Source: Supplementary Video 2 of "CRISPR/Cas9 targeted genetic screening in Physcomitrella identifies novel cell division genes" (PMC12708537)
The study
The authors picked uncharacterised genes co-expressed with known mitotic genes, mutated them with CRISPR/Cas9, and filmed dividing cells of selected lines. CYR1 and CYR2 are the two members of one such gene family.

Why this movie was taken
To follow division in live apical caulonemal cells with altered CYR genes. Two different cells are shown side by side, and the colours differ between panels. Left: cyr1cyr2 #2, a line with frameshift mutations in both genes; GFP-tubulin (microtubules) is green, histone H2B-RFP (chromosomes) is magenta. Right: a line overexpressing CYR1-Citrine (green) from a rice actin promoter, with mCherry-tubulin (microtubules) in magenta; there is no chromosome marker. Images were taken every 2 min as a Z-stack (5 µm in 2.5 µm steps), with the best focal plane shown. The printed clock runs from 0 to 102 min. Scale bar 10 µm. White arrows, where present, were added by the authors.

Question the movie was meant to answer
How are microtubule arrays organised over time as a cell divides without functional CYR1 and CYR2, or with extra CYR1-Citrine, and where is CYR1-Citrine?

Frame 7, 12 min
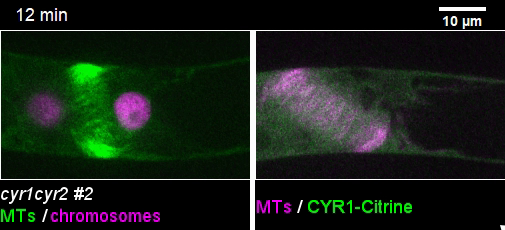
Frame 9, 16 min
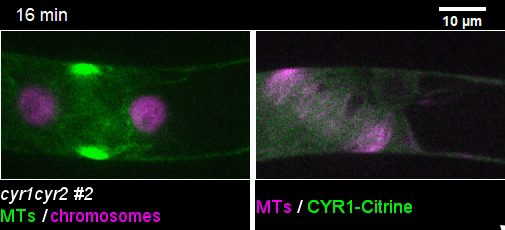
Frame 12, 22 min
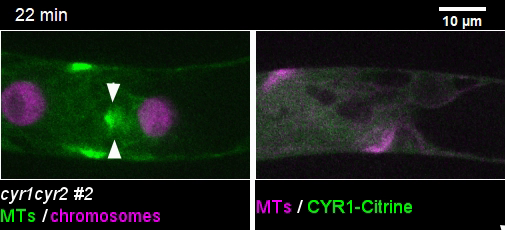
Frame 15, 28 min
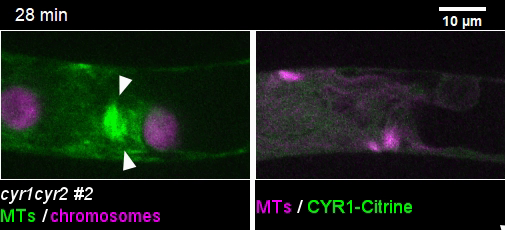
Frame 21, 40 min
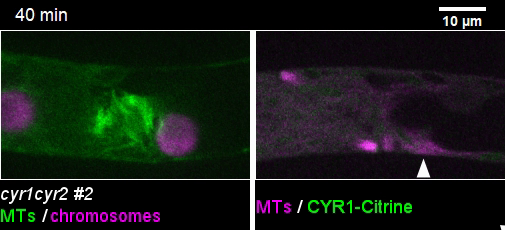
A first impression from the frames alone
The extra array is built one half at a time, and its density then shifts to its outer edges. Seen: the plane-facing band is dense first (22-28 min) and the nucleus-facing fan thickens later (32-34 min). By 36 min the nucleus-facing mass is brightest along the edge next to the nucleus and the plane-facing half is shrinking. Established: the two sides of a normal phragmoplast derive together from the spindle midzone, with plus ends toward the midplane. Inference: this order suggests that one microtubule set forms first and a second grows against it, perhaps from the nuclear side. Late density at the outer edges would fit minus-end clustering or loss from the middle better than an ordinary expanding phragmoplast.

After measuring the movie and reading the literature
A moss cell's extra phragmoplast starts out lopsided
In one mutant moss cell (1 of 1 filmed in this detail), a second cell-dividing scaffold starts denser on the side away from the nearby nucleus and evens out about ten minutes later, but the film cannot show whether its two halves are really built separately.

What cannot be tested comes first: whether the two sides of this array are separate microtubule sets. That needs polarity or nucleation markers and the full z-stack; this movie has tubulin, histone and one chosen plane per frame. All that follows concerns one array in one cell.

After the main phragmoplast of this cyr1cyr2 cell has reached the side walls, a second array appears between the old division plane and the right daughter nucleus. The authors report it as a secondary phragmoplast; they count disorganized and multiple phragmoplasts together, 4 of 12 cells in this line, without describing how the second array is built.

The lopsided start is in the pixels. A speck at 20 min becomes a dense band by 22-28 min on the side away from the nucleus, with a thinner fan between band and nucleus. Cut at the midpoint of each row, the plane side outweighs the nucleus side by 1.2-1.8 until 32 min and the sides are level at 36 min. The primary phragmoplast of the same cell stays at 0.89-1.05.

Several results go against the stronger claim. The nucleus-facing side is faint early, not absent. By the two cuts that follow the array, the balance does not shift gradually but drops between 32 and 34 min. A normal primary phragmoplast in Video 5 reaches 1.33 in one frame. The outer-edge density is clear in one frame, 36 min. The array lengthens from about 7 to 12 µm by then while the nucleus retreats, so the fan may simply fill the space that opens.

Focus is a serious rival. Cytoplasm correlation is low around the drop. Frames with a similarly sharp nucleus (24, 32, 40 min) still end with a reversed balance, but between 24 and 32 min only the fixed cut changes. I give focus or tilt 25%.

I favour asymmetric growth of one small array, about 50%: the authors' first arrowheads point at the spot itself, and both sides are present early. A second set from the nuclear side gets 20%; a bright spot at the nuclear edge at 36-40 min fits it but comes after the fan. Minus-end clustering is not shown, since loss from the middle explains the edges too. An Arabidopsis Aurora mutant already shows a lengthening phragmoplast with a widening midzone.

The other four movies show no comparable array, and the overexpression cell's secondary array shows no clear half-by-half order. What is left as new is the lopsided start in one cell. Ten searches of an open subset found no account of it, which is weak evidence of absence. Filming EB1 or the paper's SpinMi-mNeonGreen in this mutant at full depth would decide.

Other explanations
1. Two microtubule sets, the second from the nuclear side (first reader), about 20%. For: the fan reaches the nucleus, is brightest at that edge at 36 min, and a spot sits at the nuclear edge at 36-40 min. Against: the fan is faintly present from 22 min; the nuclear spot is seen after the fan, not before. Needed test: EB1 or gamma-tubulin; not possible here.
2. Focus, plane choice or tilt, about 25%. For: three planes 2.5 µm apart, one shown per frame; nuclear edge width varies 5-9 px; the cytoplasm correlation is 0.37 from 30 to 32 min and 0.44 from 32 to 34 min, close to the abrupt drop in asymmetry. Against: frames with similar nuclear sharpness (24, 32, 40 min; 5, 6, 5 px) give fixed-cut ratios 4.0, 1.7, 0.54. Weaker by the midpoint cut: 1.54, 1.78, 0.90, so only the last step is supported. Needed test: the original stack; not available.
3. The nucleus blocks the fan until it moves, or is pushed by it. Compatible with the main reading; direction cannot be told from one cell.
4. Late bright edges by minus-end clustering or by loss from the middle. Not separable with tubulin; signal falls after 38 min, so disassembly contributes.
5. Bleaching or display scaling. Rejected: within one frame one side rises while the other falls.

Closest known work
Nearest: PMC12708537 (source; opened): same movie and event, named a secondary phragmoplast. Left as new: only the lopsided start and later evening out, in 1 cell.
PMC11074315 (Arabidopsis aur1 aur2; passages opened): phragmoplast length grows about 1.5-fold and the midzone gap over 2-fold during cytokinesis. Resembles the late lengthening and edge-bright frame; differs in being the primary phragmoplast with no delay between halves, so the late part here is ordinary in kind.
PMC5371999 (review; passages opened): phragmoplast microtubules arise in an augmin- and gamma-tubulin-dependent way, plausibly on existing ones; no secondary array in the passages read.
PMC4171706 (moss and tobacco myosin VIII; passages opened): peripheral microtubules start unattached and are focused into the midzone; no second array in the passages read.
PMC11234383 (maize TAN1; passage opened): misoriented and split phragmoplasts; nothing on one-sided assembly in the passage.
Mini-phragmoplasts between nuclear microtubule systems in syncytia: recalled from memory, no primary paper found in a check, so untested.

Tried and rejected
Frame-to-frame correlation of wall regions as a focus test: near 1 throughout, probably from the static outline, so not used; the left-cytoplasm region is kept only as a warning. Arrowhead line as midplane: it jumps about 6 px between 30 and 32 min and inflates the 32-min plane-side sum. Fixed cut: confounded by the array's movement. Midpoint cut added for this reason; it confirms the lopsidedness but not a gradual shift. Profile of the CYR1-Citrine array: contaminated by arrowheads. An earlier statement that the array reaches 14 µm was corrected, since that extent includes the nuclear-edge spot.

